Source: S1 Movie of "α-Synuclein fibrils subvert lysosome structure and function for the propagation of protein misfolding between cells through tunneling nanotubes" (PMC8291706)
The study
The authors add preformed α-synuclein (α-syn) fibrils to cultured mouse catecholaminergic neuronal CAD cells, used undifferentiated, and examine how the fibrils, the cell's own soluble α-syn and lysosomes affect one another, within cells and between neighbouring cells.

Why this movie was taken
It is the fibril-treated condition of a live-imaging pair; a separate movie shows untreated control cells. CAD cells were transiently transfected with α-syn-GFP (green), a fluorescent reporter of soluble α-syn, and filming started immediately after unlabelled-in-this-view fibrils were added to the medium: only the 488 nm (green) channel was recorded, so neither the added fibrils nor lysosomes are shown. Single panel, spinning disk microscope. Each frame is a maximum projection of 36 planes (0.20 µm steps, 7.2 µm in total), 5 min apart, for 4 h. The printed clock is in hours:minutes. Scale bar 10 µm.

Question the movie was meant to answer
Does the distribution of α-syn-GFP within the cells change after fibrils are added and, if so, how and when?

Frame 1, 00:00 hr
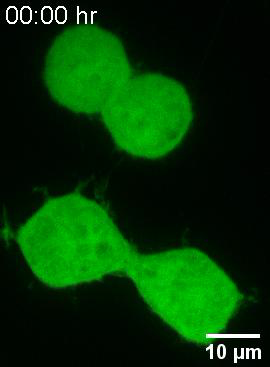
The four CAD cells hold their α-syn-GFP as a soluble pool: the reporter fills each cell body almost evenly, with no bright puncta and no clear nuclear outline, as expected of a small, mostly unfolded protein that diffuses through the cytosol and enters the nucleus. α-Synuclein also binds curved, acidic membranes reversibly, but any such fraction is too small or too dispersed to stand out here. The few dim, rounded patches are probably organelles, vacuoles or nucleoli that exclude the protein; the maximum projection through 7.2 µm would blur them and hide a nuclear boundary.

The upper two cells are round and pressed together, while the lower two are angular, bear fine filopodia or retraction fibres, and meet at a narrow neck. They may be recent daughters or simply adherent neighbours; one frame cannot tell.

Fibrils have just been added but are invisible here. In other work, cells take up such fibrils by endocytosis and route many to lysosomes, and fibril ends can template soluble α-syn into aggregates if the two meet. The experiment asks whether the soluble pool redistributes, for instance into foci, and how soon. This frame is the baseline: diffuse reporter, with no visible response yet. Foci alone would not distinguish aggregation from recruitment to organelles.

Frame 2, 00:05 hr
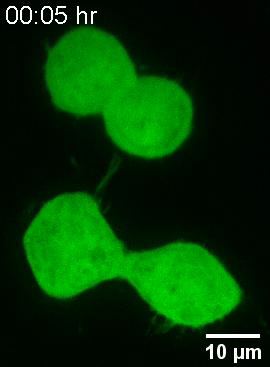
The cells' α-syn-GFP is still one diffuse soluble pool five minutes after fibril addition: no bright foci have formed and none of the four cells is visibly depleted. That is unsurprising, since any fibrils would first have to bind, be taken up and come close to cytosolic α-syn.

What has changed is the cell edge. The lower pair has remodelled its outline while staying joined at the neck: the left cell has drawn in its outer corner and lost the fine fibres there, while its partner has pulled up its lower margin and now bears short fibres along that side. Actin turnover and adhesion release probably drive this, as in ordinary motile cells, so it need not be a fibril response.

A thin process now spans most of the gap between the lower left cell and the round cell above. Its faint reporter shows that cytosol enters it, but a filopodium, a retraction fibre and an open intercellular bridge would look alike here. The lower left cell keeps its largest dim patch, about 2.5 µm across near the neck, as its outline moves, so this is a lasting structure such as a nucleolus or vacuole. The smaller patches have changed, which mobile organelles or a shift in focus could explain.

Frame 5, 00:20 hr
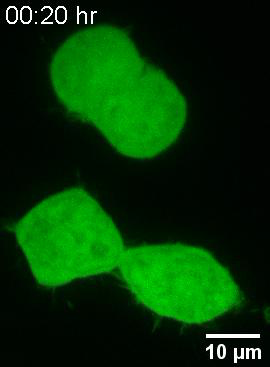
Twenty minutes after fibril addition, α-syn-GFP remains a diffuse soluble pool in all four cells, with no bright foci and no clear depletion. If fibrils have bound or entered, they have not yet gathered enough reporter to show.

The cells are instead changing their contacts. The upper pair flattens together, deepening a narrow contact of about 10 µm into a broad one of about 14 µm, probably as cell-cell adhesion spreads and cortical tension there falls, though overlap in projection could add to this. The lower pair keeps its neck about as wide as before, roughly 5–6 µm, but the two cells now meet at a sharper waist because the left cell has pulled into a taut, four-cornered shape between adhesion points. They may be neighbours or recent daughters; nothing yet shows them parting.

The process toward the upper cells thinned, shortened and vanished, which favours a transient filopodium or retraction fibre over a lasting bridge. The dark patch near the neck is still in place, as a nucleolus or vacuole would be.

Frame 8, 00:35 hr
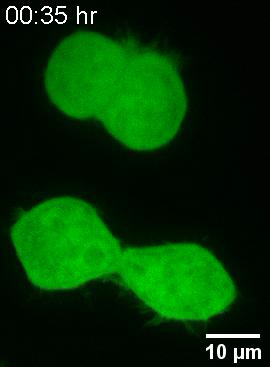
The cells still hold α-syn-GFP as a diffuse soluble pool at 35 minutes: no bright foci persist and no cell has visibly dimmed. Any fibrils that have entered have not concentrated enough reporter to show.

The upper pair is rearranging around its contact. The right cell has shifted up alongside its partner, both outlines have rounded, and the cleft on the lower side has reopened. The fine protrusions on that side have gone, while a fringe has grown on the opposite side, probably actin-driven ruffles and filopodia. The previous note's steady spreading of adhesion therefore looks doubtful; cells sliding over one another, overlapping in projection, fits better.

The lower pair remains joined at its narrow neck as the left cell rounds its corners, so separation has not progressed. Its dark patch near the neck now looks larger and more sharply rounded. That could be a swelling vacuole, or a nucleolus better resolved after the cell changed shape; this channel cannot decide.

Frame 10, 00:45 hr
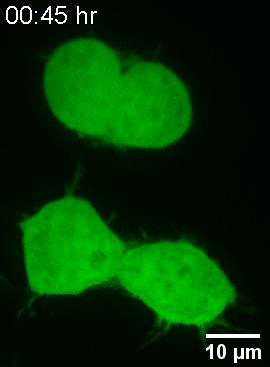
The cells still keep α-syn-GFP as a diffuse soluble pool 45 minutes after fibril addition, with no bright foci or visible depletion. Any uptake or templating has not yet redistributed enough reporter to see.

The upper pair has rocked about its contact: the lower cleft filled in first, fringed by short protrusions, then a sharp cleft opened on the opposite side as its fringe shrank. This reversal supports cells shifting against each other rather than steadily spreading their adhesion.

The lower left cell rounded briefly, then became angular, with fine processes at its corners and a new one reaching toward the upper pair. Its partner has blunted its tapered end against the junction and extended longer fibres below, so the two are not parting. Actin protrusion and anchored retraction fibres probably explain this, without requiring fibrils.

The dark patch near the neck has become smaller again, which weakens the swelling-vacuole idea. Several patches in its partner now stand out more clearly, perhaps organelles or nucleoli better resolved as that cell changes shape.

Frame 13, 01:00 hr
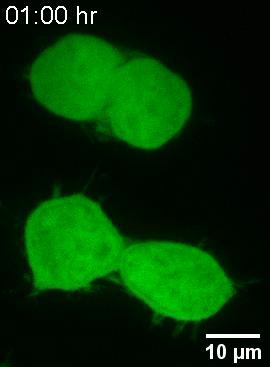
The cells have still not gathered α-syn-GFP into bright foci one hour after fibril addition. The lower left cell's cytosol looks more mottled, but its brighter patches are faint and merge into the diffuse pool. All four cells have dimmed slightly since the start, the upper two by 6–8% and the lower two by less. A gradual loss without foci fits bleaching, perhaps with rounding or focus adding to it, and is not evidence that soluble protein has been recruited.

The upper pair partly separates: both cells round up and their contact narrows as the left cell shifts outward, then it broadens a little again. Fringes of thin protrusions, probably actin-based, bridge the clefts, so the cells stay attached.

The lower pair also keeps its junction. Its neck briefly thins while fine strands span the cleft beneath it, then the left cell bulges back against its partner, which favours a flexible adhesion over progressive separation. The partner smooths into a spindle as its patches fade, while the left cell's dark patch persists near the neck. Filopodia or retraction fibres, including the process toward the upper pair, turn over within five minutes.

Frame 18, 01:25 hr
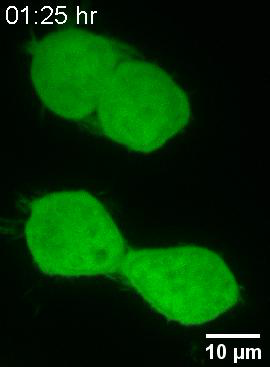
The cells still hold α-syn-GFP as a diffuse soluble pool 85 minutes after fibril addition, with no bright foci and no clear further dimming. Whatever fibrils have bound or entered, detectable recruitment of the reporter lags behind.

The lower left cell's interior is now easier to read. Its dark patch near the neck, about 2 µm across, has sharpened, and a smaller one shows beside it. At 01:20 the large patch sits inside a brighter region with a sharp border, while the far side of the cell is broader, dimmer and mottled. The brighter region could be the nucleus, which a small protein enters freely, with nucleoli as the dark patches. Alternatively the dim region is the nucleus and the patches are vacuoles or large endosomes in the cytosol. Without a nuclear or lysosomal marker neither is proven.

That cell kept its lower outer corner until 01:20, then drew it in within five minutes, as expected when an adhesion lets go. Its partner changed from an oval into a teardrop tapering to the neck, so the junction probably bears tension but holds. The upper pair lined up side by side, then slid back out of line, reopening the lower cleft without detaching.

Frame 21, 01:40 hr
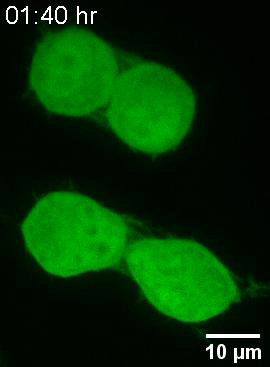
The cells still keep α-syn-GFP as a diffuse soluble pool 100 minutes after fibril addition, with no bright intracellular foci. A cluster of bright specks appeared at 01:30 but lay outside the cells and was gone five minutes later. It was probably one drifting particle caught in several planes of the projection, so it is not evidence of aggregation.

The lower left cell shows a group of reporter-excluding patches on the side facing its partner. They faded to one clear patch at 01:35, then reappeared in a similar arrangement, so focus or cell shape may govern their visibility more than new formation. They lie within the brighter part of the cell, which fits either several nucleoli in a nucleus or vacuoles grouped in the cytosol. The upper left cell shows a central dim spot from 01:30, perhaps a nucleolus.

The upper cells briefly broadened their contact, then rounded up and narrowed it. In the lower pair, the left cell lost its outer fibres and bulged toward its partner, whose far tip extended, blunted and sharpened again, consistent with cycles of adhesion and release while the junction holds. A slightly dimmer seam crosses that junction at 01:35–01:40, for the first time, which fits two abutting cell edges better than a wide open bridge.

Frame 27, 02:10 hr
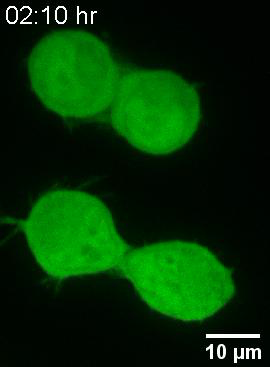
The cells still hold α-syn-GFP as a diffuse soluble pool at 130 minutes: faint graininess comes and goes, but no bright focus persists inside any cell. Specks outside the lower left cell at 02:05 vanished by 02:10, like the earlier drifting particle.

The reporter-excluding patches in the lower left cell stay on the side facing its partner throughout, even as the cell reshapes, so they are probably lasting structures, either nucleoli or vacuole-like compartments. The upper left cell's dim spot fades and a different one shows lower down. By 02:05–02:10 that cell has a sharp border between a brighter region, which holds the new spot, and a dimmer, patchier one. A nucleus with a nucleolus turning into view would fit, but a vacuole in bright cytosol is not excluded.

The lower left cell narrows toward the junction, ending pear-shaped, while its outer corner repeatedly sharpens and blunts before sending out a forked process. Its partner's far tip draws out at 02:05 and blunts by 02:10. Adhesion and release at both outer ends probably load the junction, which holds. The upper pair stays round and attached, with thin protrusions still bridging its clefts.

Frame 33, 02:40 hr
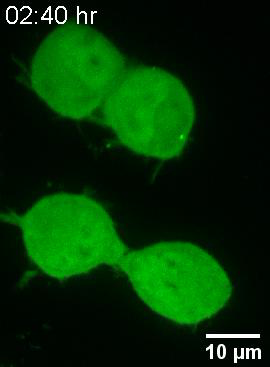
The upper right cell shows the first candidate α-syn-GFP focus of the movie: a small punctum at its outer edge, faint at 02:35 and brighter at 02:40, while the surrounding pool stays diffuse. Local recruitment of soluble α-syn to a fibril at the membrane or in an endosome could produce this, but so could reporter-bearing debris on the surface. Specks also lie outside this cell near the contact, a cluster between the pairs appears only at 02:35, and a spot on the lower right cell's edge at 02:20 was gone five minutes later. Persistence will help decide; no cell is visibly depleted.

Both upper cells now divide into a brighter, sharply bordered region and a dimmer, patchier one, and the brighter region holds a dark spot about 2 µm across. A nucleus filled with reporter, about 11–12 µm wide and excluding it from a nucleolus, would fit, with organelle-rich cytosol as the dimmer part; the punctum lies on that dimmer side. Without a nuclear marker this stays a guess. The two cells press together again.

The lower left cell keeps its patches. Its partner extends a process at 02:25, then rounds its tip within five minutes, and their junction holds.

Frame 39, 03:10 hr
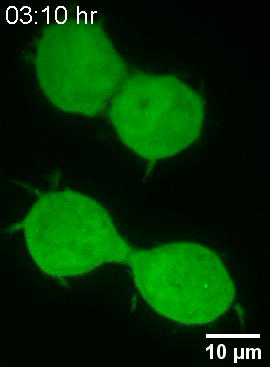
Two cells now carry a persistent α-syn-GFP focus, while nearly all the reporter stays soluble. The upper right cell keeps its punctum at or just inside its outer margin until 03:00, about 25 minutes in all, then loses it by 03:05. That persistence argues against a drifting particle, but dispersal, release from the surface and movement out of the imaged depth could each explain the loss.

The lower right cell gains a punctum at its far tip at 02:45. It travels about 5 µm inward by 03:00, then stays nearly still. Internalised fibril with recruited reporter, perhaps carried in or on an endosome, would fit, but a particle moving over the upper surface would look the same in projection. Neither cell dims measurably, so templating, if any, has consumed little soluble protein.

The lower left cell forms no clear focus; its reporter-excluding patches fade at 03:10, perhaps through a change in shape or focus. Both pairs remain attached as fine protrusions turn over.

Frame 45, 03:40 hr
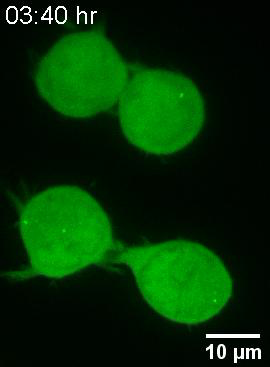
Α-Syn-GFP foci now appear in several cells, while most reporter stays diffuse and no cell is visibly depleted. The lower left cell, focus-free until now, gains a central punctum at 03:30, about 7 µm from its nearest edge, then a second near its outer margin. The upper right cell gains a punctum at 03:20 and keeps it for 20 minutes; it sits more than 6 µm from where the earlier one was lost, so it is probably a separate focus, and it ends about 3 µm inside the outline. Its neighbour shows one at its upper edge only at 03:15 and 03:20. The lower right cell retains a punctum that shifts outward, with other specks coming and going.

This spread makes a chance particle less likely. Recruitment of soluble α-syn to internalised fibrils or endolysosomal membranes would fit, but one channel cannot separate these from material on the upper or lower surface, and the untreated control is needed.

The lower pair's junction weakens but stays connected: a dim seam crosses it around 03:20–03:25, where the reporter falls to about 70% of the cell level, then the left cell rounds back, leaving a few strands to its partner's tapered end. Cortical contraction after partial adhesion loss probably explains this, without needing fibrils.

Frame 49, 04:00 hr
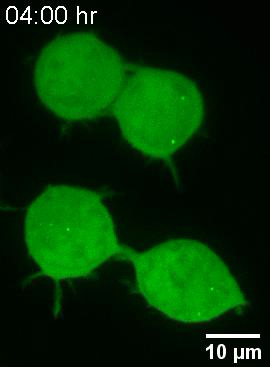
By four hours, three of the four cells carry α-syn-GFP foci within their outlines, yet most reporter stays soluble and no cell is visibly depleted. The lower left cell keeps its central punctum throughout. A second sits nearby at 03:50 and 03:55 but is only faint specks by 04:00, and one at its upper edge disappears. The upper right cell keeps its older punctum and gains another at its margin from 03:45, which brightens over 15 minutes and ends slightly inside the edge. The lower right cell holds one or two. The upper left cell has none now.

Lasting foci beside fleeting ones would fit soluble α-syn recruited to internalised fibrils or endolysosomes at different depths. Growth by templating remains unproven, as does fibril dependence without the control.

The lower pair stays joined. The strands between the cells narrow to about 1 µm and half the cell brightness at 03:45, then consolidate into a short reporter-filled tether about 2 µm wide while the partner draws out its far tip. Whether it is one open bridge or two processes held together cannot be told.

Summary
CAD cells keep most α-syn-GFP as a soluble pool that fills each cell body and its fine processes. Added fibrils must bind, be taken up and meet this pool, or alter the membranes it binds, before the reporter can gather. For about 2.5 h it stayed diffuse in all four cells, and the only bright specks were fleeting or outside them. The upper right cell then carried a punctum at its margin (02:35–03:00) and, from 03:20, a probably separate one elsewhere that lasted to the end. The lower right cell gained one at 02:45 and the lower left cell a central one at 03:30. At 04:00 these three cells held foci. The upper left cell had only a brief one at its edge, at 03:15–03:20. Every cell dimmed gradually by about 8–14% over four hours, starting well before the foci, which fits bleaching better than depletion.

Meanwhile the cells kept remodelling their edges, probably through actin and adhesion turnover. The upper pair broadened its contact to about 14 µm (00:20–00:40), then narrowed it to roughly 4–8 µm. The lower pair's neck, 5–9 µm wide in the first hour, thinned to a tether about 2 µm wide. Much of this preceded the foci and need not be a fibril response.

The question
Yes: the distribution changes, but modestly and late. α-Syn-GFP goes from diffuse (00:00 to about 02:30) to diffuse plus a few small foci, first convincingly at 02:35–02:40 and in three of four cells at 04:00. In the untreated movie I found no comparable focus inside a cell over the same four hours, although specks outside cells occur there too. That supports a role for fibrils, but the control has few cells, 15 min intervals and coarser optical sections. "How" is only partly answered. Neither movie shows whether foci are soluble α-syn templated onto fibrils, reporter recruited to endolysosomes, or material on the cell surface, because neither fibrils nor lysosomes are visible and depth is projected. One focus in the upper right cell brightened over 15 min, while the lower right cell's showed no steady growth. Four cells are too few to give a rate.

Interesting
The lower pair ends joined by a reporter-filled tether (04:00). It may be a cytoplasmic bridge that could pass α-syn, or two closely apposed processes. A dim seam across the junction at 01:35–01:40 and 03:20–03:25 leans toward apposed cells. I am sure the connection persists, not that it is open. Bleaching one cell and watching its partner, plus membrane, actin and midbody markers, would tell.

The lower right cell's punctum moved about 6 µm between 02:45 and 03:00, ending over 4 µm inside the outline, then nearly stopped. It could be an endosome carried along microtubules, or a particle on the upper surface. My confidence in transport is low. Labelled fibrils with a surface quencher, faster 3D imaging and nocodazole would separate these.

The lower left cell kept reporter-excluding patches on the side facing its partner from the start (clear at 00:35 and 01:25), before any focus; they later faded. Untreated cells show similar round patches, so fibrils are not needed to make them. They lie in brighter, sharply bordered regions, as does the dark spot in each upper cell at 02:35, so nucleoli in a reporter-filled nucleus are at least as likely as vacuoles or endosomes. Nuclear, nucleolar and lysosomal markers in treated and untreated cells would identify them and show where the foci form.

